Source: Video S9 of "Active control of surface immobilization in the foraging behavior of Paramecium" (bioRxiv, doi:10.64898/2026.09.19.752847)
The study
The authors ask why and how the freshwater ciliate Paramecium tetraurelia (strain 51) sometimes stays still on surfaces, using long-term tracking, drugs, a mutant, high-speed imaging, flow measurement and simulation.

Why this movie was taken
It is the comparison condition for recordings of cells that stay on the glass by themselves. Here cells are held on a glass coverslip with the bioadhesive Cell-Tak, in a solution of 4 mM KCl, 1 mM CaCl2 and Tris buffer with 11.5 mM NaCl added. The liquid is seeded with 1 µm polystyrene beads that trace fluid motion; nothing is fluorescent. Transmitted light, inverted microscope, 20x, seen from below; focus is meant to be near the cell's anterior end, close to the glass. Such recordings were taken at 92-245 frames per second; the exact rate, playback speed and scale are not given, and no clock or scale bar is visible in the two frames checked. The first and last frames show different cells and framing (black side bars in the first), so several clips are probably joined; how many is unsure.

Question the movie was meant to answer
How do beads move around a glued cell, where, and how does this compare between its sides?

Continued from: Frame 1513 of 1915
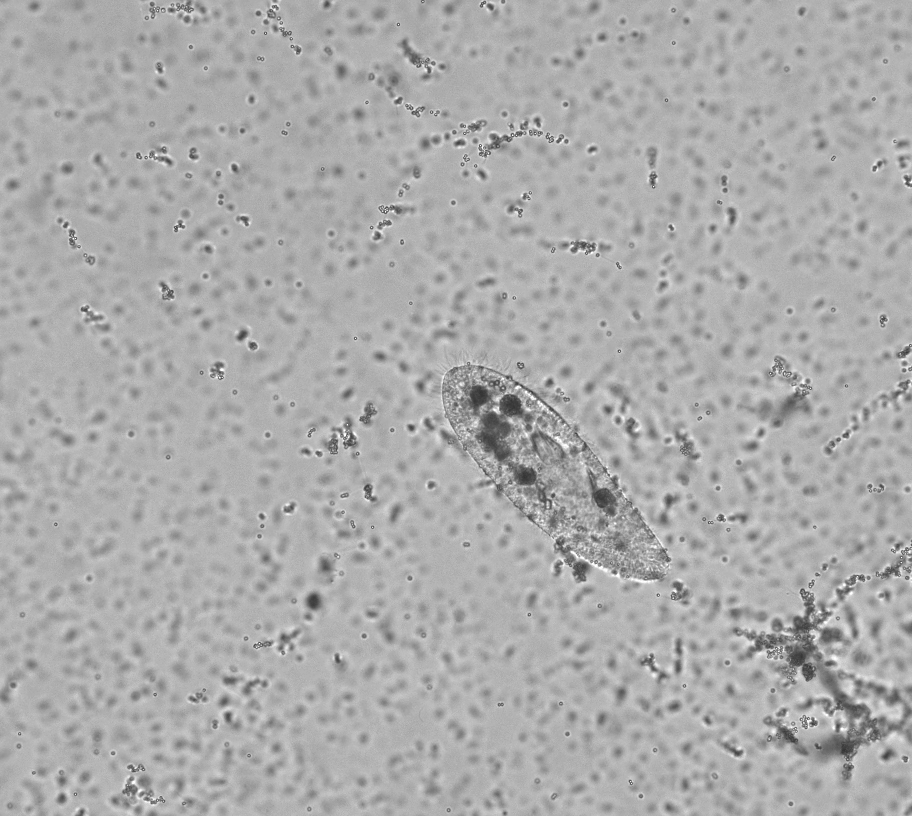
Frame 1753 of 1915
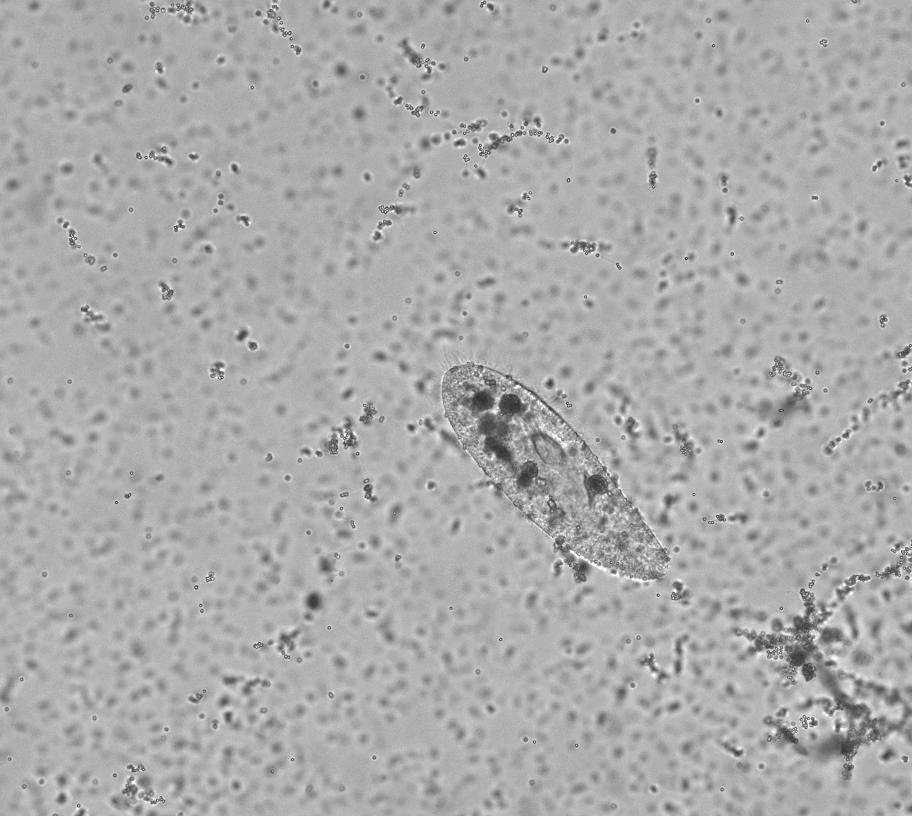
The contractile vacuole completes another cycle. The bright spot is absent at first, returns near frame 1549 at the same site, enlarges for about 180 frames, and vanishes within four frames near 1735, about 260 frames after its previous emptying. It holds its place while the food-vacuole-like inclusion streams past, so it is anchored to the cortex, and a gradual rise with a sudden fall argues against a crystal drifting through focus. Gluing has not stopped this cell from pumping out osmotic water.

Cyclosis carries that inclusion steadily along its flank toward mid-body, by about a twentieth of the cell's length, while the pair at the rounded end barely shifts. On the other flank, the dark mass draws out lengthwise and the round inclusion beside it becomes oval. These may be vacuoles turning or being deformed by the stream. The dark-rimmed profile keeps its place, as an anchored buccal cavity should. The star-like figure resolves into small angular blocks, so it is probably a group of crystals.

Beads keep streaming in along both flanks, at about one cell length per 115-140 frames, and out past the rounded end. Inflow on the presumed buccal flank is similar to that on the other, and the direction never reverses. Individual ciliary strokes are still not visible.

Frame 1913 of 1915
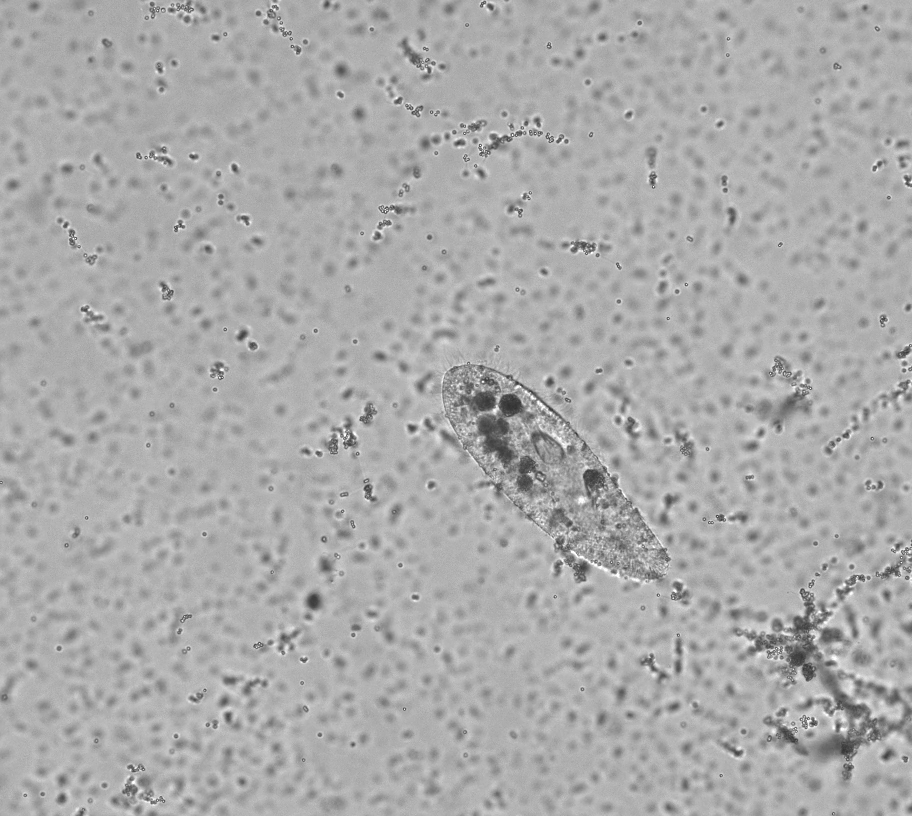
The contractile vacuole starts to refill at its fixed site. The bright spot beside the food-vacuole-like inclusion, on the presumed buccal flank, is absent at first, returns near frame 1813, enlarges, and is still there at the end, with no emptying yet. The empty phase lasts about as long as the one before, so the organelle is cycling regularly, as expected of a cell that keeps taking up water by osmosis.

Cyclosis continues but is slow here. That inclusion edges only slightly toward mid-body, while across the cell small angular, crystal-like bodies sharpen beside another inclusion and the neighbouring dark masses rearrange into rounder lobes. The outline, the rounded-end pair and the dark-rimmed profile hold still.

The ciliary pump is unchanged: beads enter along both flanks and from ahead of the narrow end and leave past the rounded end, while stuck clusters stay. The two flanks draw water about equally in this cell. The second cell drew it in on one flank and sent it away on the other, so glued cells do not share one flank asymmetry, and in neither is the oral side certain.

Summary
Three glued Paramecium cells appear in turn (frames 1-653, 657-1269, 1273-1913). No clock is shown; if the cells are about 110 µm long, bead jitter suggests roughly 30 frames per second of real time. All three act as pumps: beads are drawn in from ahead of one end and along the flanks and driven out past the other end. With normal rearward strokes the intake end, bead-coated in the first cell and narrow in the others, is anterior. Single strokes are not resolved.

The loosely tethered first cell jerks repeatedly. Flow nearly stops near frames 101 and 153, and reverses for about ten frames near 337-345 and 581-589, as the anterior end is pulled in. The other two cells pump without reversal, and their cortex stays fixed while inclusions creep by cyclosis. In the third, a contractile vacuole fills slowly and empties abruptly near frames 1475 and 1735. Gluing stopped locomotion, but not pumping, streaming or, in that cell, water expulsion.

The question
The movie answers where beads go: toward the anterior end and flanks, then rearward, at up to about a cell length per 90 frames. Flank comparison differs between cells. In the second, beads rush in on the flank opposite the presumed oral side and drift away, at less than half that speed, on the oral side. In the third, both flanks draw about equally. In the first, inflow from a distance is strong beside one flank only, but its oral side is unknown. With three cells, one focal plane and uncertain tilt and oral sides, no asymmetry shared by glued cells is shown.

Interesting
1. The first cell's two clearest jerks coincide with flow reversal (near 337-345 and 581-589), and blunt postures outlast it. The reversal is clear; calcium as its trigger is inferred from known avoiding reactions, which can occur spontaneously in 20 mM NaCl with low calcium [PMC9946239]. Calcium imaging during bead tracking, and a mutant lacking ciliary calcium current, would test it.

2. The second cell has unequal flanks and the third has nearly equal ones. Oral ciliature, body tilt against the glass or debris could each explain this. Bead tracking at several depths in cells with known orientation, compared with self-immobilized cells, would separate them.

3. The third cell's contractile vacuole cycles about every 260 frames, perhaps 9 s (frames 1273-1913). I am confident of its identity from slow growth, sudden loss and fixed site, less so of its real period. The cycle should lengthen at higher osmolarity.

